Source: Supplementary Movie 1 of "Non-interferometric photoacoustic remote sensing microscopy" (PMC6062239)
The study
The authors develop a non-contact optical microscope. A pulsed 532-nm laser excites light-absorbing material, and a continuous 1310-nm beam focused on the same spot reads the resulting brief changes in reflected intensity. They test it on phantoms, chicken embryos and mouse ears.

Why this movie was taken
It is the real-time imaging test, on capillary beds in the chorioallantoic membrane of a living chicken embryo (other embryos in the study carry melanoma tumours; none is mentioned for this recording). No dye or label is used; brightness (black to red to yellow, colour scale not explained) should reflect the absorption-dependent signal, here from blood. Single panel, en-face view, mirror-scanned and interpolated; signals are not depth-resolved. 30 frames per second, about 2 s in all; field about 50 µm wide. No clock or scale bar.

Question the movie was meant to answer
Can capillaries be imaged in real time in living tissue without contact or label, and does their position or brightness vary during the recording?

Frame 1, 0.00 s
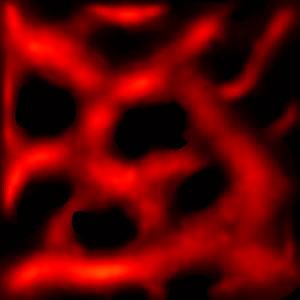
The chorioallantoic membrane is the chick embryo's breathing organ: its dense capillary plexus lies just beneath the shell membranes, where red cells take up oxygen and release carbon dioxide. The embryonic heart drives blood through it, and in birds those red cells are nucleated and packed with haemoglobin. Haemoglobin absorbs strongly at 532 nm, so blood supplies the contrast here without a label, while the tissue between vessels stays dark because it absorbs little.

In this frame the capillaries form a closed mesh of short, repeatedly joining segments, most roughly 5 µm wide, around islands of bloodless tissue about 10 µm across. Such a mesh puts much blood close to the exchange surface and offers many alternative routes. Known CAM plexuses expand partly by inserting tissue pillars that split vessels, which may have shaped these islands, but one frame cannot show that.

Nearly all segments contain blood, though the signal varies along them. Brighter stretches probably hold more red cells in the beam's path, but depth relative to focus could produce the same pattern, and individual cells are not resolved. Flow cannot be judged yet; the following frames test whether the vessels hold position and whether their blood signal fluctuates.

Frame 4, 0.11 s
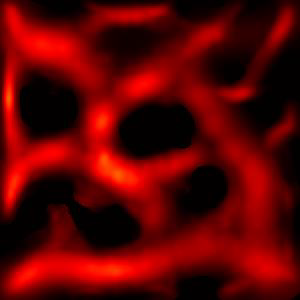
The plexus keeps its architecture while the blood signal inside it fluctuates. The same junctions and tissue islands persist to within about 1 µm, and a tenth of a second is far too short for vessel growth or pillar insertion.

The clearest change is in the faint link between the two lower-left islands. It loses signal partway along, regains it, then loses it again, so the vessel has not closed or been pruned. On the same frames the junction beside the central island does the opposite, brightening, dimming and brightening again, and so does the short segment at the right edge, about 30 µm away. Red cells and plasma gaps passing independently through separate capillaries would not be expected to switch in step, so a difference between successive scans is the likelier cause, although three changes are few.

At typical capillary speeds of a few hundred micrometres per second, a cell would travel about 10 µm between frames, roughly one mesh segment, so neither flow direction nor speed can be read here.

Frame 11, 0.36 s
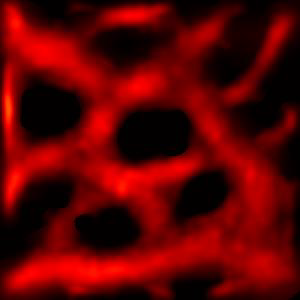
The plexus stays open and blood-filled, with no lasting rerouting over about 0.25 s. That is roughly one heartbeat at the rates known for mid-incubation chick embryos, but the frames cannot show whether a pulse reached these capillaries. Each frame carries almost exactly the same total signal, as if rescaled, so a brightening of the whole mesh would have been removed; only the sharing of signal between vessels can be read. The central island's edges wander by up to about 1 µm, no more than the jitter between neighbouring frames, and that jitter would also hide a slight pulsatile widening.

The lower-left link again carries signal along most of its length and thins only briefly, so it is a persistent vessel whose short gaps are probably detection noise at low signal.

The junction beside the central island dims and brightens in turn at every frame, and the separate segment at the right edge rises and falls with it. Neither a heartbeat nor a passing red cell would reverse two distant capillaries at each frame, so this alternation probably comes from the scan, perhaps sweeping in opposite directions on successive frames. Flow itself remains inferred.

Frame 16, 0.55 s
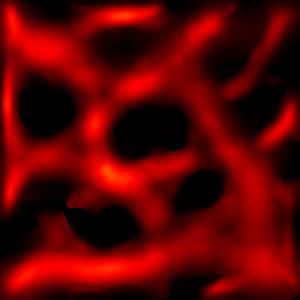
The plexus keeps its geometry, and the change here that is not simply frame-by-frame lies in the left limb of the central island. It is dimmest at 0.40 s, gains blood signal over the next three frames to 0.51 s, then partly dims. More red cells in this stretch could do that, as could better focus.

The limb below the island behaves differently. It flares at 0.44 and 0.51 s and fades in the frames between, exactly out of step with the right-edge segment, so both belong to the every-other-frame alternation already seen. The junction is bright at 0.40 and 0.55 s, when the lower limb is dim. The left limb's fading and the junction's brightening at 0.55 s might suggest a red-cell cluster moving about 8 µm in one frame, but the junction's change falls on the same beat, so neither speed nor direction can be taken from it. Beneath its alternation, the right-edge segment has grown steadily stronger since the start, perhaps from more red cells or a slight focus shift.

The lower-left link breaks, rejoins and breaks again, now with an unnaturally straight edge. That points to scan interpolation at low signal rather than red cells passing in single file.

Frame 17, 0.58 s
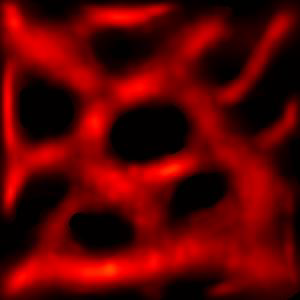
The plexus is unchanged, and blood signal appears to shift from the junction at the lower left of the central island into the limb below it. The junction dims as this limb brightens, its peak lying about 10 µm further along. The right-edge segment dims at the same moment although it lies on no such route. All three change in the direction their every-other-frame alternation predicts, so no group of red cells need have moved, and the step cannot be turned into a flow speed or direction. The left limb, which has not followed that alternation, hardly changes.

The lower-left link is continuous once more and its straight-edged gap is gone, confirming an intact vessel and a scan or interpolation fault. Small bright patches now dot the lower vessel; they could be uneven red-cell packing, but no single cell can be identified.

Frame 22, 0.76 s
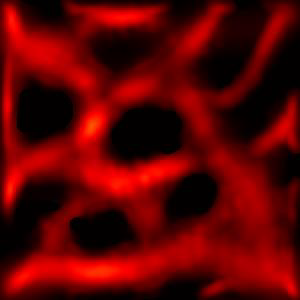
The left limb of the central island gains blood signal over this interval and keeps it. After dimming at 0.62 s it is bright from 0.65 s onward and strongest at 0.76 s. It strengthens in place instead of handing its signal to the next segment, so a steadily larger share of red cells there, or better focus, fits better than a cluster in transit.

The lower-left junction and the limb below the island instead trade brightness almost every frame. The junction is up at 0.62 and 0.69 s, the limb at 0.65 and 0.73 s, and by 0.76 s both are bright together. The right-edge segment rises and falls with the junction throughout, without being part of the same route. An alternation this fast, shared by separate capillaries, probably comes from the scan, so it gives no flow direction.

The limb above the island dims by the last frame as the left limb stays bright, so the signal is shared unevenly between neighbouring capillaries. The lower-left link again fades and returns, the plexus otherwise staying open.

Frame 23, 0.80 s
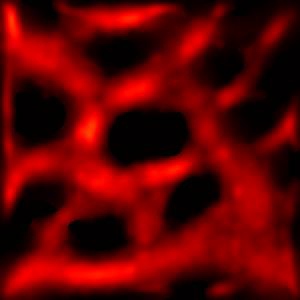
The capillaries stay open while the mesh begins to slide as a whole. The clear islands now lie about 0.5–1.5 µm from their places at 0.58 s, all shifted toward the left-edge and bottom vessels, and the left-edge vessel fades as it nears the limit of the field. Embryo movements and tissue contractions are known to displace this membrane (PMC6303259), so tissue motion is a natural cause; scan drift is another.

The limb above the island regains its signal, so its dimming was transient. The junction and the right-edge segment dim as the lower limb brightens, the usual every-other-frame exchange, so flow direction stays unresolved.

The long upper-right capillary dims mid-length between two brighter stretches. That could be a plasma-rich gap between red cells, but a single frame cannot exclude noise or a focus change.

The central island looks about 1.5 µm wider, but the flanking capillaries shift outward with its edges. Stretching of the scan therefore fits better than capillary narrowing or tissue growth within one frame.

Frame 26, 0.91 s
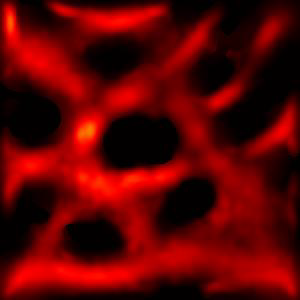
The perfused mesh keeps sliding together, by a further 1 µm or so, and by 0.91 s lies about 2.4 µm from where it started with its connections unchanged. This carries the left-edge vessel out of the field: it fades by 0.87 s and is largely missing at 0.91 s, which is not closure. Vessels and islands moving together point to embryo motion or scan drift, not remodelling.

Around the central island, some of the apparent blood redistribution looks tied to the scan. The island is wide at 0.80 and 0.87 s and narrow at 0.84 and 0.91 s, and its left limb is brightest in the two narrow frames. The junction also brightens then, closing the gap toward the lower limb seen at 0.80 s. Capillaries cannot plausibly reshape tissue this way from frame to frame, so alternating scan geometry probably contributes to both changes. The left limb nevertheless stays bright in every frame, so real differences in red-cell content or depth may lie underneath.

The upper-right capillary carries continuous signal at 0.84 and 0.87 s, then dims again at about the same place. A fixed weak stretch suits a dip out of focus better than a travelling plasma gap.

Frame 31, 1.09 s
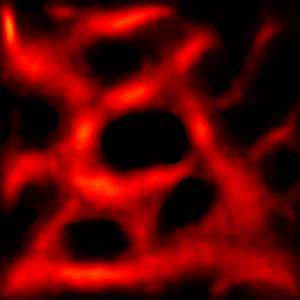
The plexus stays open at the far point of its slide: the mesh lies 2.2–2.6 µm from its starting place throughout and moves little. Within it the blood signal changes over several frames. The capillary on the right of the central island brightens, with small setbacks, from 0.91 to 1.09 s, while the upper-right capillary is continuous at 0.95 and 0.98 s, then fades and ends as a thin, dim thread. The short right-edge segment also ends thin and dim.

Uneven sharing of red cells at branch points could produce such opposite trends: in model microvessel networks, red cells divide non-uniformly where a channel splits (PMC5114676). A tilt or depth shift accompanying the slide is at least as likely, because the two neighbouring vessels fade together while the membrane is displaced. Constriction is unlikely, because capillaries lack smooth muscle and this took about 0.1 s; weaker signal alone can make a vessel look narrower.

The left limb of the central island remains bright at 1.09 s although the island is wide, so its signal does not simply follow the width changes.

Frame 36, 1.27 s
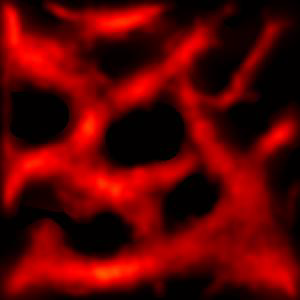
The upper-right capillary regains its blood signal as the mesh starts to slide back, so its fading up to 1.09 s was a temporary loss of contrast, not the start of closure. It stays thin and dim at 1.13 s, brightens at 1.16 s, and by 1.27 s is a continuous channel meeting the capillary beside the central island, whose own bright peak has softened. By then the mesh has returned about a third of the way. Red cells shifting between branches could reverse the opposing trends, but a membrane rocking through focus as it moves explains both the fading and the recovery.

At 1.20 s the upper-right capillary seems to bend into a hook and detach from its outer part, then rejoins by 1.24 s. No vessel remodels that fast, so weak signal and interpolation probably redraw its path, which also makes its apparent width unreliable.

The lower-left link is whole at 1.24 s but widely interrupted at 1.27 s, too abrupt for pruning. The left-edge vessel faintly returns as the mesh moves back, as expected if it had only left the field.

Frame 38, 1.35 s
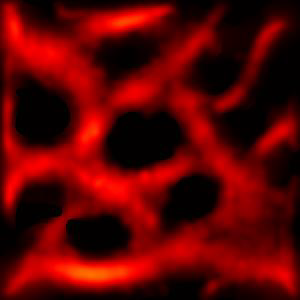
The plexus stays perfused and its mesh unchanged, while the blood signal around the central island again switches for one frame. At 1.31 s the left limb and the far part of the lower limb brighten together, as the junction between them and the capillary below the left island dim; by 1.35 s these changes have largely reversed. One red-cell cluster cannot be in both limbs at once. The right-edge segment dims and recovers on the same frames, so the every-other-frame scan alternation explains this more simply than separate clusters with plasma between them, and flow direction stays unresolved.

The bottom vessel brightens over all three frames as the broad lower-right vessel area fades. Red cells may be redistributing, or a slight membrane tilt may be changing focus; the bright peak shifts only a few micrometres, too little to measure flow.

The lower-left link is rejoined, though still faint and square-edged, so its wide gap at 1.27 s was not pruning. The upper-right capillary fades and recovers, but its inner connection is faint again, making its apparent reattachment at 1.27 s weak evidence of restored filling.

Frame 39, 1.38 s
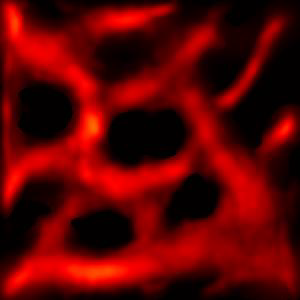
The plexus stays open, and blood signal now runs almost unbroken from the left limb of the central island through the junction into the lower limb. The left limb brightens and its peak tightens, while the junction loses its small bright spot but stays well filled. More red cells along this route could explain it, as could sharper focus. The left limb's peak moves less than 1 µm, and several tissue islands shift the same way, as the mesh continues its slide back; about half of its 2.6 µm displacement has now been undone. Tissue or scan motion therefore explains the peak's shift better than travelling blood.

The broad lower-right vessel regains signal while the bottom vessel's peak softens slightly. The opposing trend at 1.35 s was therefore brief, which argues against a lasting tilt or rerouting, though rocking through focus remains possible. The right-edge segment brightens at its outer end and thins toward the plexus.

The lower-left link is continuous without its square edge, further supporting an intact vessel with interpolation faults.

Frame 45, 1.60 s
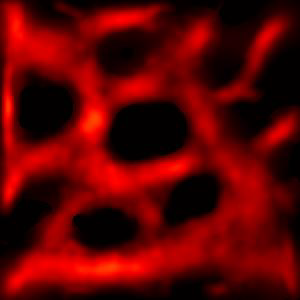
The plexus stays open, and its most stable feature is the bright patch in the left limb of the central island. It persists through the whole 0.22 s, moving only about 1 µm and changing slightly in shape, and the same stretch has been bright since about 0.65 s, travelling with the mesh as it slid away and back. Over nearly a second, a group of red cells flowing at typical capillary speed would have left. This stretch therefore probably offers a consistently strong signal because of its blood depth or focus, though steady refilling by passing cells or stalled cells could also hold it bright.

The far lower limb brightens at 1.45 s, dims as the junction brightens at 1.49 s, and brightens again at 1.53 s. This is the every-other-frame alternation and reveals no direction.

The left-edge vessel regains strong signal from 1.49 s as the mesh settles about 1 µm from its starting place, confirming that it had left the field rather than closed.

The upper-right capillary shows a short side spur at 1.42 and 1.60 s. Its recurrence could mark a faint real branch, but interpolation remains likely.

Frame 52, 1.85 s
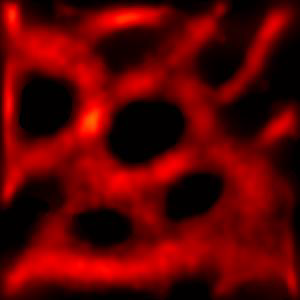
The plexus stays open and blood-filled, and its brightest stretches strengthen and weaken in place rather than travel. The left limb of the central island keeps its bright patch throughout, with the peak shifting by no more than about 1 µm, which extends its persistence since 0.65 s to 1.2 s. Fixed differences in blood depth or focus, or steady refilling by passing cells, fit better than a moving cluster.

The far lower limb brightens at 1.67 and 1.75 s and fades in the frames between, on the same alternating beat as before, while the right-edge segment does the reverse. The junction no longer joins in: it stays weak and steady until a brief rise at 1.78–1.82 s. One red-cell stream coupling junction and limb would not lose one partner this way, so direction remains unknown. The upper-right capillary ends smooth, without its spur, which comes and goes and is probably an interpolation fault.

Several heartbeats have probably passed by now, yet a plexus-wide pulse can be neither seen nor excluded, because every frame carries the same total signal.

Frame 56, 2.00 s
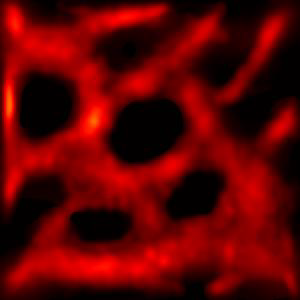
The plexus ends the roughly 2 s recording open, blood-filled and with the same mesh, so nothing suggests vessel growth, closure or lasting rerouting. The mesh has come back from its 2.6 µm slide to within about 1 µm of where it began. The left limb of the central island still carries its bright patch, now seen in place for about 1.3 s. A single passing red-cell group would have left, so a fixed depth or focus advantage, steady refilling or stalled cells remain the likelier causes.

The upper-right capillary breaks mid-length at 1.93 s, rejoins with a hook at 1.96 s and is smooth by 2.00 s. A plasma gap could contribute, but the stray fragments and recurring hook favour weak signal redrawn by interpolation.

The lower limb still brightens and dims on alternate frames, with the right-edge segment opposite to it, while the junction changes little. The left-edge vessel strengthens over the last frames and is brightest at 2.00 s, at the field boundary, so added red cells cannot be told from scan or focus effects. Overall, the capillaries keep their connections and their signal varies, but flow remains inferred.

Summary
The chorioallantoic membrane exchanges gases by passing haemoglobin-filled red cells through a dense capillary mesh. Haemoglobin absorption probably outlines that mesh here, around nearly bloodless tissue islands.

From 0.00 to 2.00 s the main junctions and islands persist, with no growth, closure or lasting rerouting. The largest event is a slide of the whole mesh: it starts around 0.6–0.8 s, reaches about 2.6 µm at 1.05–1.09 s, is about half undone by 1.38 s and leaves it about 1 µm from its starting place. It carries the left-edge vessel out of the field and back. Around its far point the capillary right of the central island brightens while the upper-right capillary fades; these trends partly reverse by 1.27 s. From about 0.65 s the central island's left limb holds a bright patch in place.

Much of the flicker reverses at nearly every frame: the right-edge segment does so in 51 of 55 steps and the lower limb in 47, opposite to it. The junction joins in for about the first second. Separate capillaries switching together like this point to the scan, so the exchanges between junction and lower limb give no blood speed or direction. A plexus-wide pulse cannot be judged, because every frame has nearly the same total signal, as if rescaled.

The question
Partly. Capillaries are recognisable without label in a living embryo at about 30 frames per second: the same mesh appears at 0.00, 0.58, 0.91, 1.38 and 2.00 s. The movie cannot itself demonstrate non-contact operation.

Position varies modestly. The mesh keeps its connections but shifts together by up to about 2.6 µm and mostly returns. Embryo movements and tissue contractions are known to disturb imaging of this membrane (PMC6303259), so tissue motion is likely, but scan drift is not excluded.

Relative brightness clearly varies, but the movie offers at least three sources besides blood: the every-other-frame alternation (lower limb dim at 0.55 s, bright at 0.58 s), vessels crossing the field edge (left-edge vessel largely missing at 0.91 s, bright at 2.00 s), and focus or interpolation in weak vessels. Moving red cells may add to this, but no signal could be followed along the limb–junction–limb route, so flow is not shown.

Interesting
First, the bright patch in the central island's left limb persists from about 0.65 to 2.00 s and moves with the mesh. It could mark stalled red cells, steady refilling, or blood lying favourably in focus. A vessel turning in depth is another possibility: in this membrane, vertical connecting vessels appear as optically dense spots (PMC6303259), although those are wider than capillaries. I am confident of its persistence, not of its cause. Depth stacks and fluorescently labelled red cells would separate these.

Second, neighbouring capillaries changed in opposite directions between 0.91 and 1.27 s. Uneven sharing of red cells at branch points could do this, but the timing matches the mesh's slide, so tilt through focus is the better guess. Simultaneous red-cell and plasma labels, imaged faster with focus tracking, would test it.

Third, blood signal in the lower right forms a broad, dim area with few clear islands throughout. It could be a wider vessel, overlapping capillaries, a sheet not yet divided by tissue pillars, or the reverse: capillaries merging as pillars are lost, a process proposed for this membrane (PMC8669669). Its breadth is fairly certain, its identity is not. Confocal imaging with an endothelial marker, repeated over hours to days, could resolve it.

